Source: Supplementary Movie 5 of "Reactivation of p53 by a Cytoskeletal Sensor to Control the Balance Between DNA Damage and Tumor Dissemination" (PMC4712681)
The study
The authors use human melanoma cell lines in collagen and in mouse xenografts to ask how actomyosin contractility, oxidative stress and DNA damage relate to how tumour cells move. One protein they follow is PIG3 (TP53I3), a p53-induced oxidoreductase.

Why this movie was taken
It is the control of a pair. A375M2 melanoma cells, a highly contractile line, stably carrying GFP and empty vector, were injected under the skin of nude mice; the partner movie shows cells overexpressing PIG3. Tumours 5-9 mm across were imaged in anaesthetised mice by two-photon microscopy, about 50 µm deep on average. Green is GFP in the tumour cells; the paper does not say what the magenta channel shows. Single panel, 24 frames; the printed clock runs from 0 to about 1 h 55 min, so about 5 min per frame if evenly spaced. Scale bar 15 µm. The colour bar at lower right is labelled Time.

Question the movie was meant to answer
Do control tumour cells move within the living tumour, and if so how many, with what shape and in what manner?

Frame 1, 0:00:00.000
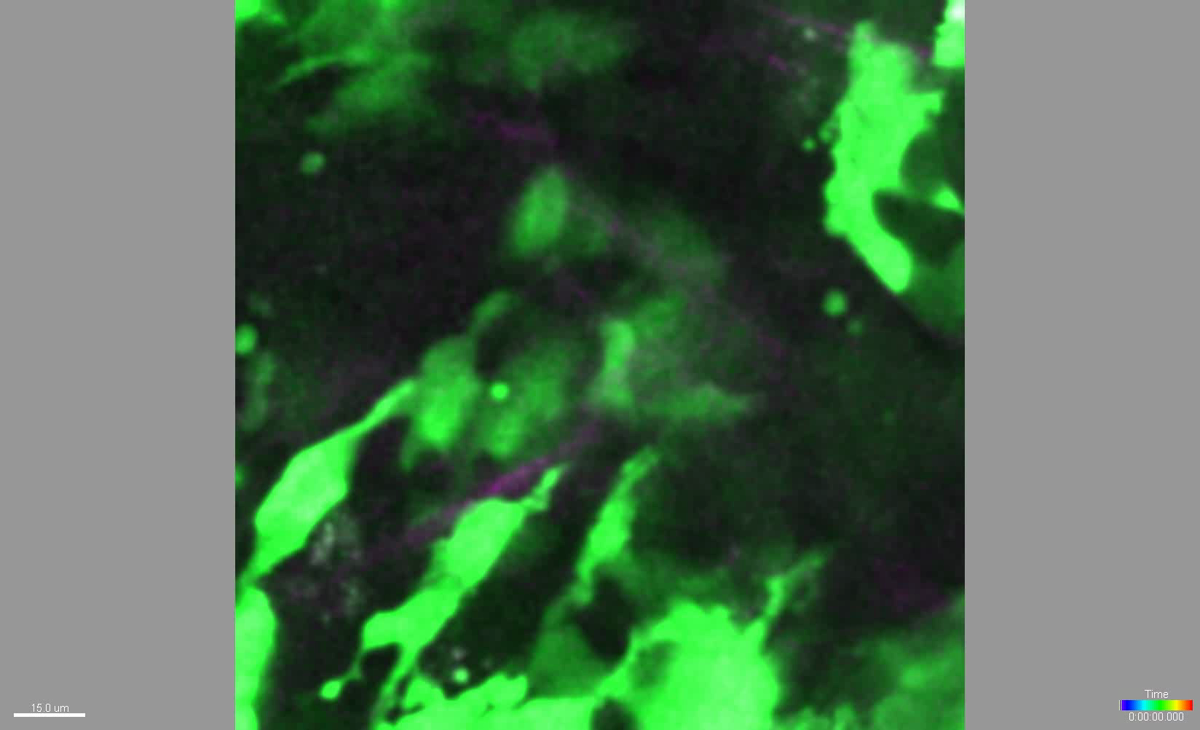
This is a living melanoma under mouse skin, where GFP-filled A375M2 cells share space with unlabelled host cells and matrix. Cytoplasmic GFP reports each cell's shape but not its myosin, oxidants or DNA damage. In other work, A375M2 cells in collagen are often rounded and amoeboid: ROCK-driven myosin II contracts the cortex, raises internal pressure and pushes out blebs, so they can squeeze through gaps with little adhesion. More elongated cells rely more on actin-driven protrusion and grip on the matrix. With empty vector only, these cells give the baseline for asking whether PIG3 changes movement.

At the start, the tumour cells are mixed in shape. Near a dense tumour mass, several spindle-like cells, one roughly 50 µm long, lie nearly parallel, with thick bodies tapering into thin processes that point away from the mass. One lies beside a fibre-like structure, probably collagen seen by second harmonic signal, which may guide them. Dimmer, blurred cells probably sit out of the focal plane, or express less GFP. Small round GFP bodies could be cell fragments or blebs cut in section. The alignment suggests polarity, but one frame cannot show which cells move, or which end leads.

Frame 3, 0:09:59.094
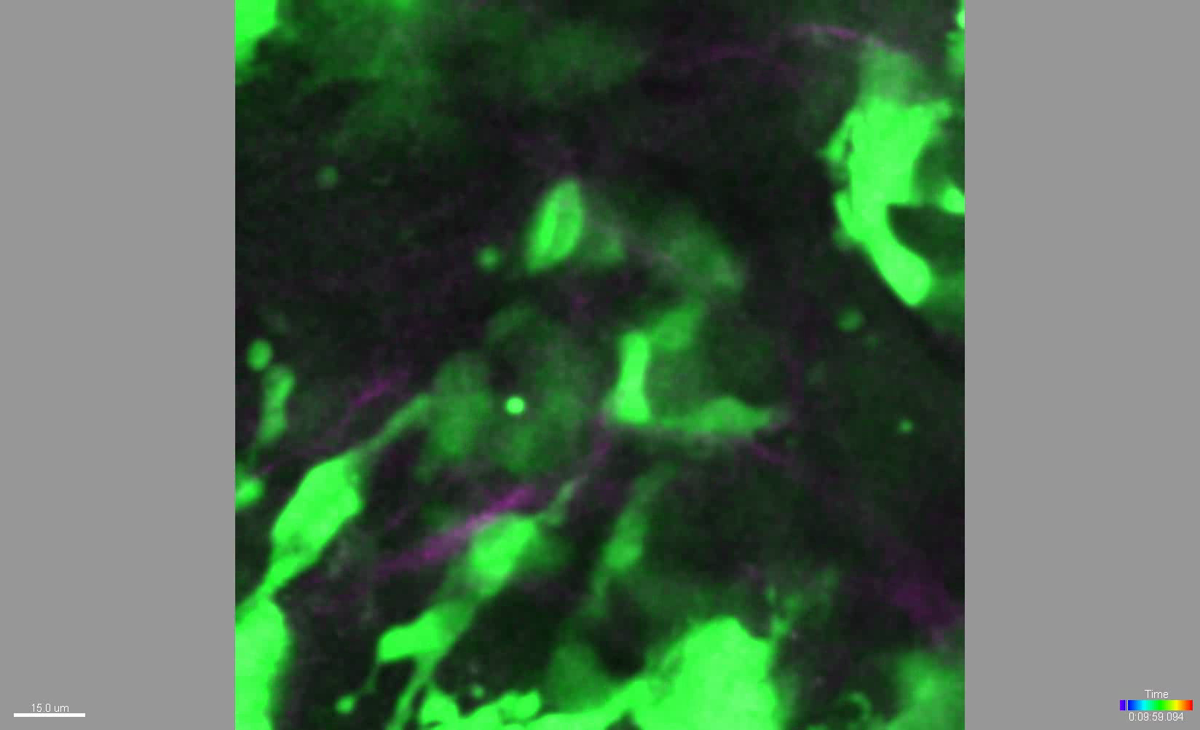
Most of the apparent motion here is tissue drift, not migration. Tumour cells, round GFP bodies and fibres all shift together by about 4-5 µm in the same direction, probably from breathing or tissue relaxation under anaesthesia. Relative to their neighbours, the spindle cells keep their positions and orientation, with no clear advance of a body or retraction of a rear.

The tissue also appears to have moved in depth: some spindle cells and their processes fade, while the fibres and several deeper or shallower cells sharpen together. Fading tips therefore cannot be read as retraction, nor can the small body newly visible near the oval cell be called a shed bleb. The long spindle beside the fibre now shows two bright parts joined by a dim waist, so what I described as one cell may be two end to end, or one cell bending out of the plane.

Ten minutes without clear displacement suggests slow or anchored cells, but does not exclude later movement.

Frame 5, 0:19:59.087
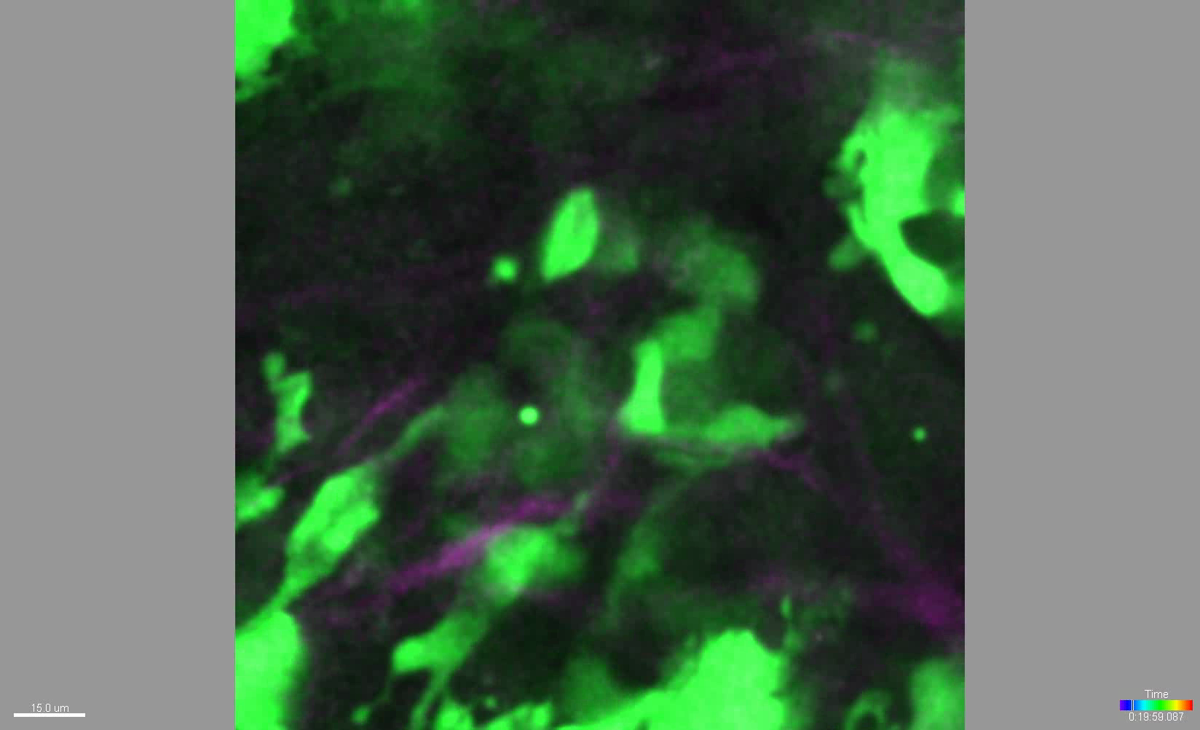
The tumour cells still hold their places. The tissue carries cells, isolated round bodies and fibres another 3-4 µm in the same direction as before, and once that is discounted no cell body clearly advances past its neighbours. Any migration over these ten minutes must be small, on the order of a micron.

The apparent shape changes again fit a shift in depth. The spindle beside the fibre loses its sharp outline and forward process while the fibre sharpens. The oval cell's dim centre fills in, and new notches and a short projection appear on the large mass. These could include real cortical blebbing or protrusion, but changes across many cells at once favour a new optical section. The fine curved process now seen arching from a dim spindle toward the horizontal cell was probably already there.

The outer spindle keeps its long process and its contact with the neighbouring mass, so it is probably anchored. High contractility need not mean rapid travel: myosin II can tension a cell that adhesion or dense matrix holds in place.

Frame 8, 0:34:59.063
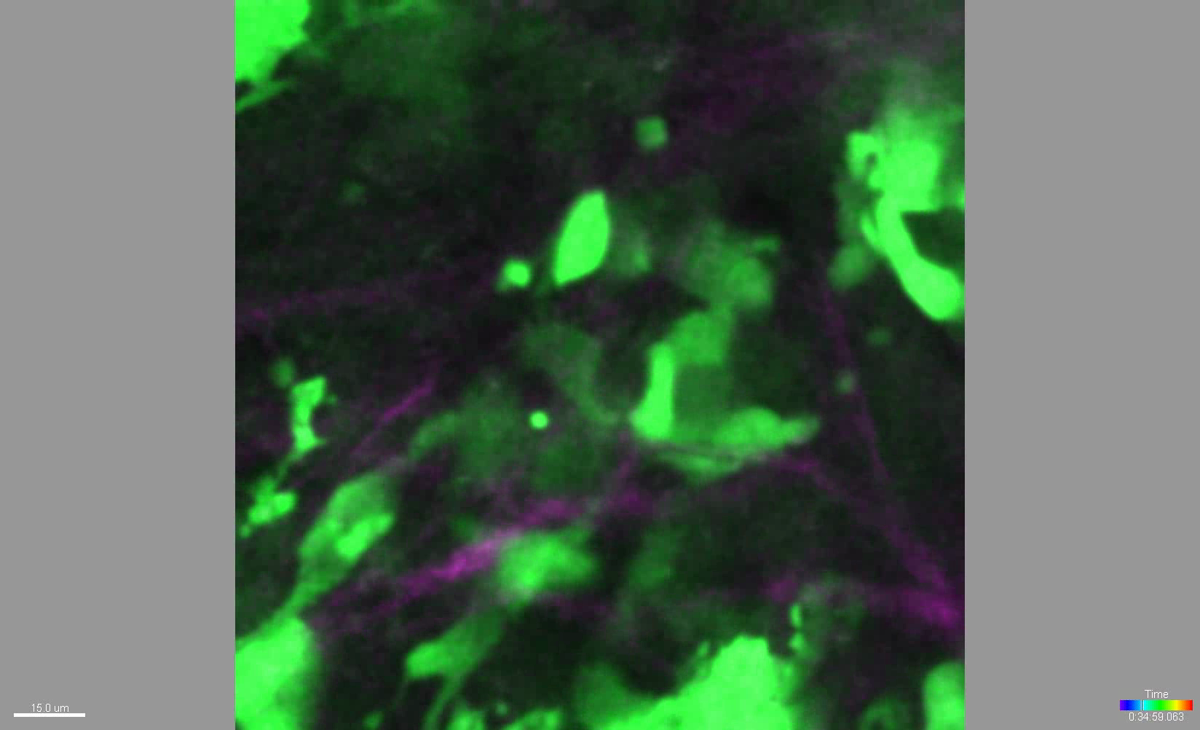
The tumour cells still stay put, and the evidence is now stronger because the tissue has largely settled. Nearly all the drift, about 2-2.5 µm, comes in the first five minutes, together with another apparent change of depth: fibres sharpen, a dim tailed cell emerges and the fine curved process fades. Over the following ten minutes, the oval, upright and horizontal cells keep their positions relative to one another and to the fibres. Persistent adhesion, matrix confinement or weak polarity could each hold them there.

The outer spindle cell's body dims, then a patch along one flank brightens again while its outline stays in place. This is probably a changing section or uneven GFP, not travel. The large cell's lobed edge could include cortical blebs, but depth explains it equally well.

One exception is a GFP-positive body about 6 µm across, which appears abruptly at the end in previously empty tissue while its surroundings hardly change. A small rounded cell or fragment may have entered the plane; its route is unseen.

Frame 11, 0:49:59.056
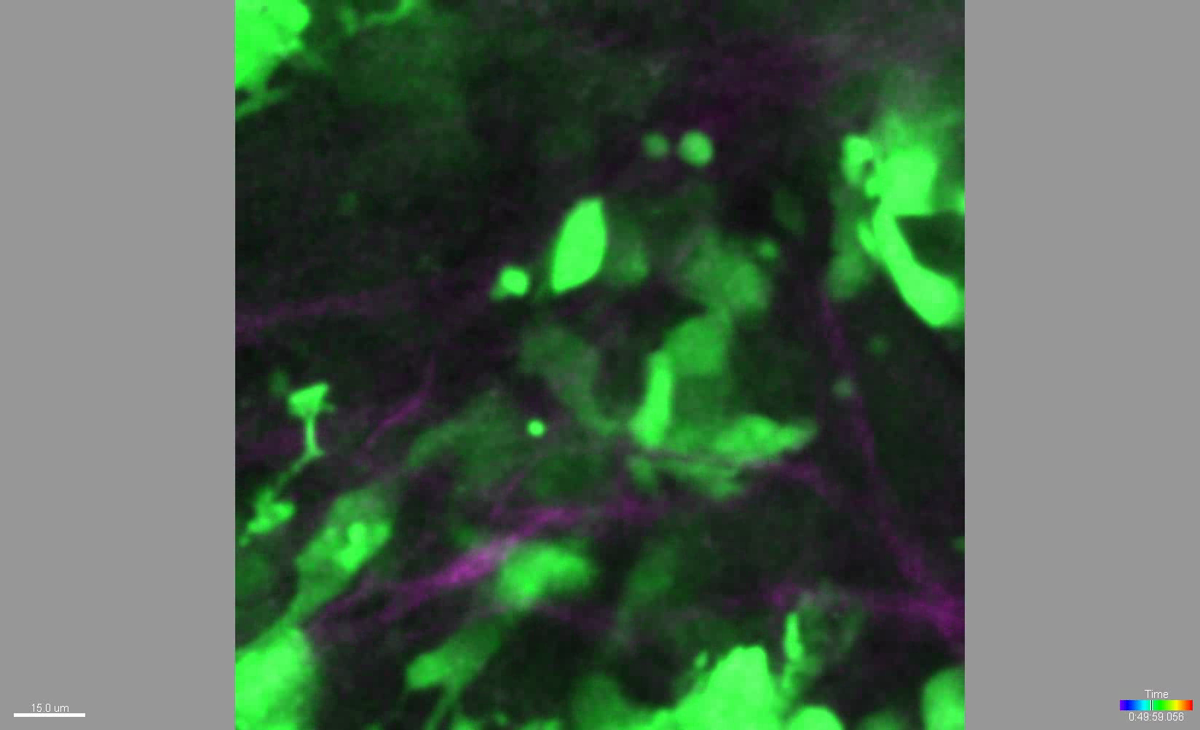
One small GFP-positive body now appears to travel, while the larger tumour cells stay anchored. The body that came into view at 35 minutes slides about 10 µm past the oval cell over 15 minutes, after allowing for 1-2 µm of tissue drift. It covers roughly 4 µm in each of the first two five-minute intervals, then slows to about 2 µm, going from boxy to elongated to round. That suits amoeboid movement, in which cortical contraction pushes a weakly attached cell through gaps. At only 7 µm wide, though, it may be a section of a cell, a fragment, or a host phagocyte carrying GFP. A dimmer body remains near its starting point: possibly shed cytoplasm, possibly a second object entering the plane.

The two-lobed cell near the outer spindle keeps its place, but its lower lobe thins steadily into a stalk, losing about half its area, beneath a head that ends little larger than it began. Its top and foot stay fixed, so this is reshaping without travel. The head does not keep what the stalk loses, so cytoplasm probably also leaves the section, perhaps into the thin tail below; slight tilting could contribute.

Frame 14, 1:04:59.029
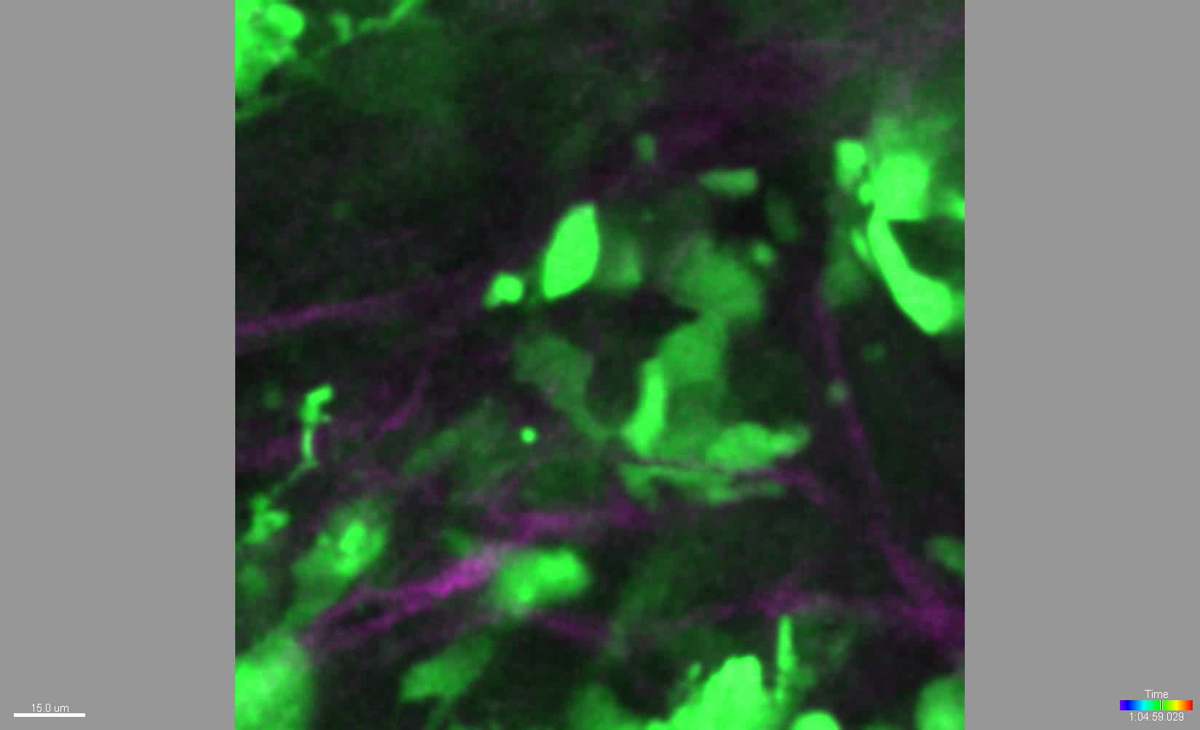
The small GFP-positive body is still migrating, now with a clear polarity, while the large tumour cells stay anchored. It covers another 10 µm or so after discounting about 2 µm of late tissue drift. Most of that comes in the first five minutes, when its front reaches out about 8 µm but its rear advances only about 2 µm, turning a round body into a comma about 13 µm long. It then slows to roughly 2 µm per five minutes, keeping a blunt front and tapered rear along the edge of a dark gap. Switching between round and elongated suits amoeboid squeezing, probably with rear contraction, though no blebs are resolved and a host phagocyte remains possible.

The dim body behind it shifts a few micrometres away and partly back, so it is less likely to be simply shed, immobile cytoplasm.

The stalked cell also changes, without travelling. Its broad head narrows to a hook, mostly in one five-minute step in which one corner pulls in by about 4 µm while its opposite arm, its stalk and the neighbouring cells hardly change. A change confined to one side of one cell points to real retraction, probably by local contraction, more than to a new optical section.

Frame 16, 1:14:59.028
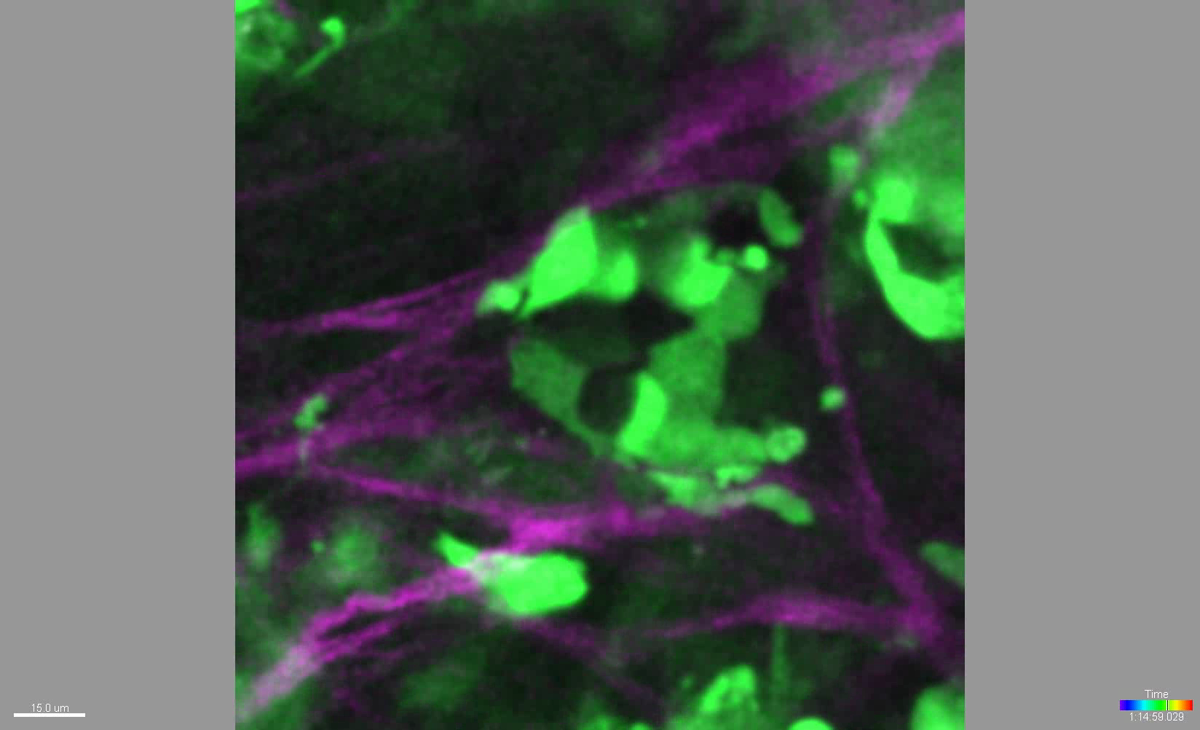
The travelling body fades, while a second GFP-positive strand starts to extend beneath the nest and the large tumour cells stay anchored. The comma-shaped traveller dims with little advance, and by the end only a faint strand follows the rim of the dark gap where it lay. It has probably left most of the section, or thinned as it rounds the gap. The body that brightens just beyond was already there, dimly, so it is not the traveller's new position.

The strand at the nest's lower edge first brightens and lengthens, which a depth change could mimic. In the next five minutes its tip bends past the bordering fibre and gains about 5 µm while adjacent cells keep their places, so real protrusion is likely.

Fibres sharpen almost everywhere while the stalked cell and lower mass fade, so much of the rest reflects a new optical section. This section shows the architecture better: packed, angular tumour cells form a nest around unlabelled spaces, bordered by fibre bundles that could confine them. The oblong cell below lies across a fibre, a possible adhesion site, its tapered process now distinct though already faintly present.

The horizontal cell's tip now ends in a rounded knob about 7 µm wide. A bleb is possible, but so is a neighbouring cell coming into focus.

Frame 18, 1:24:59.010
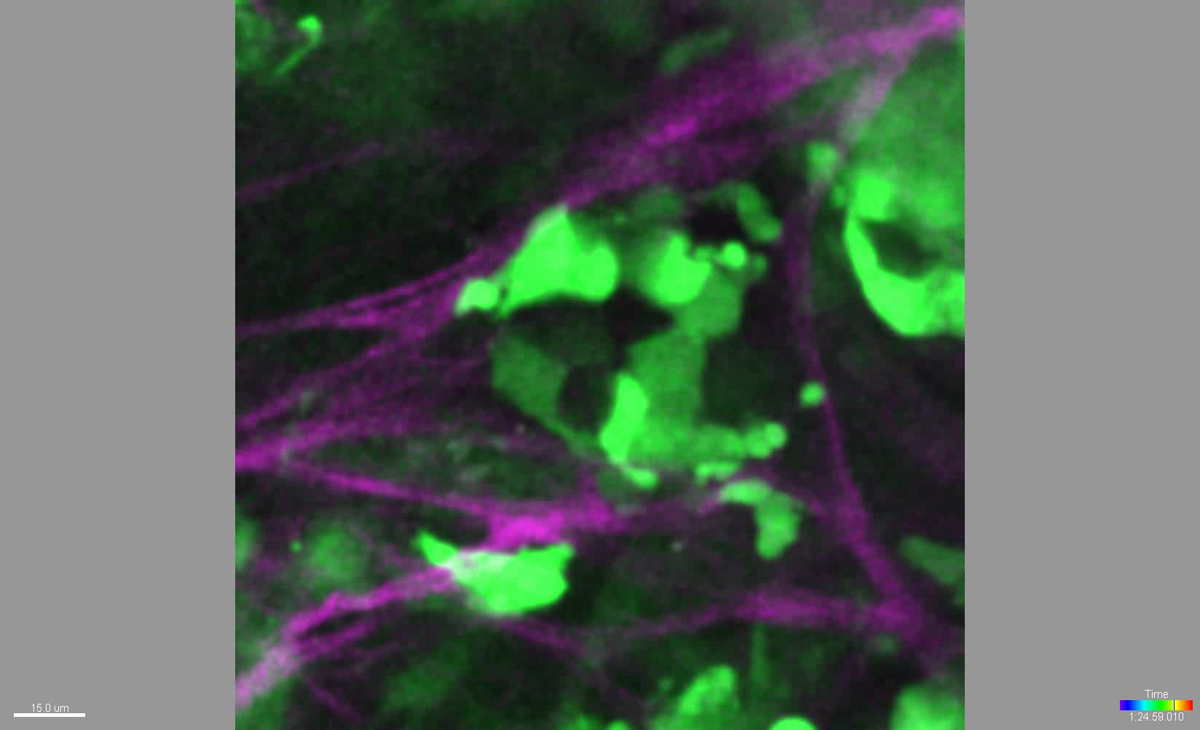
The GFP-positive strand below the nest now pushes clear of it, while the larger tumour cells stay anchored. After discounting almost 5 µm of tissue drift, its front advances some 8 µm into the darker gap beyond the nearby fibre bundle. The front swells into a bulb, then broadens and turns. Meanwhile the thin middle and trailing part disappear, and what began as a strand about 30 µm long ends as a compact hook of roughly 20 µm. A rear that shortens as the front fills suggests contraction driving cytoplasm forward through a narrow space, and a front that bends away suggests it is not simply following the fibre. A separate rear piece leaving the plane is possible, as is a GFP-carrying host phagocyte.

The oblong cell on the fibre stays put but begins to protrude: one corner pushes out about 3 µm in ten minutes while its body and the fibres hold steady.

At the dark gap, the faint strand left where the traveller faded shortens toward the oval body, whose upper end lengthens by about 2 µm. The traveller may be creeping round the rim, though a depth change could do this. The rounded knob resolves into two small lobes; blebbing or overlapping cells could explain that.

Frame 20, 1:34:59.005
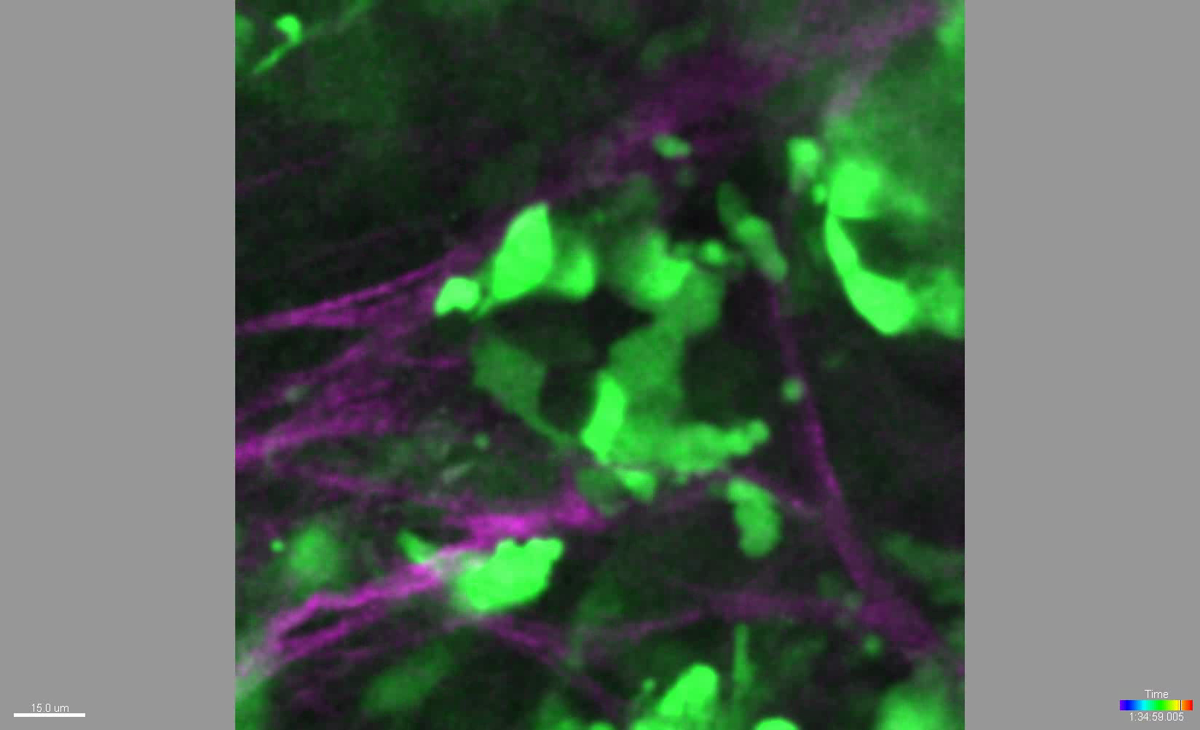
A GFP-positive body now leaves the rim of the dark gap beside the nest, while the larger tumour cells remain anchored. In the first five minutes the faint strand on the rim disappears and the oval body there becomes brighter, shorter and about 8 µm wide. Then a bright body some 15-18 µm long stretches against the adjoining fibre, its lower end about 8 µm further on after discounting over 4 µm of shared drift. A dimmer body remains where the oval has lain since about 40 minutes, so the rounding may be one cell sliding over another rather than one cell changing shape. The mover could be the earlier traveller arriving round the rim, or a cell from another depth. Stretching beside a fibre suits contraction-driven squeezing, but the driving force is not seen.

The hook-shaped body below the nest has stalled at its front, while its rear closes up by about 5 µm, leaving it compact. Rear contraction is a likely cause.

The oblong cell stays on its fibre but keeps protruding, by another 2-3 µm, and the advancing edge becomes scalloped, with knobs 2-3 µm wide. The advance began before the upper fibres dimmed, so it is probably real; the knobs could be cortical blebs. A small body emerging in the upper bundle has no clear route.

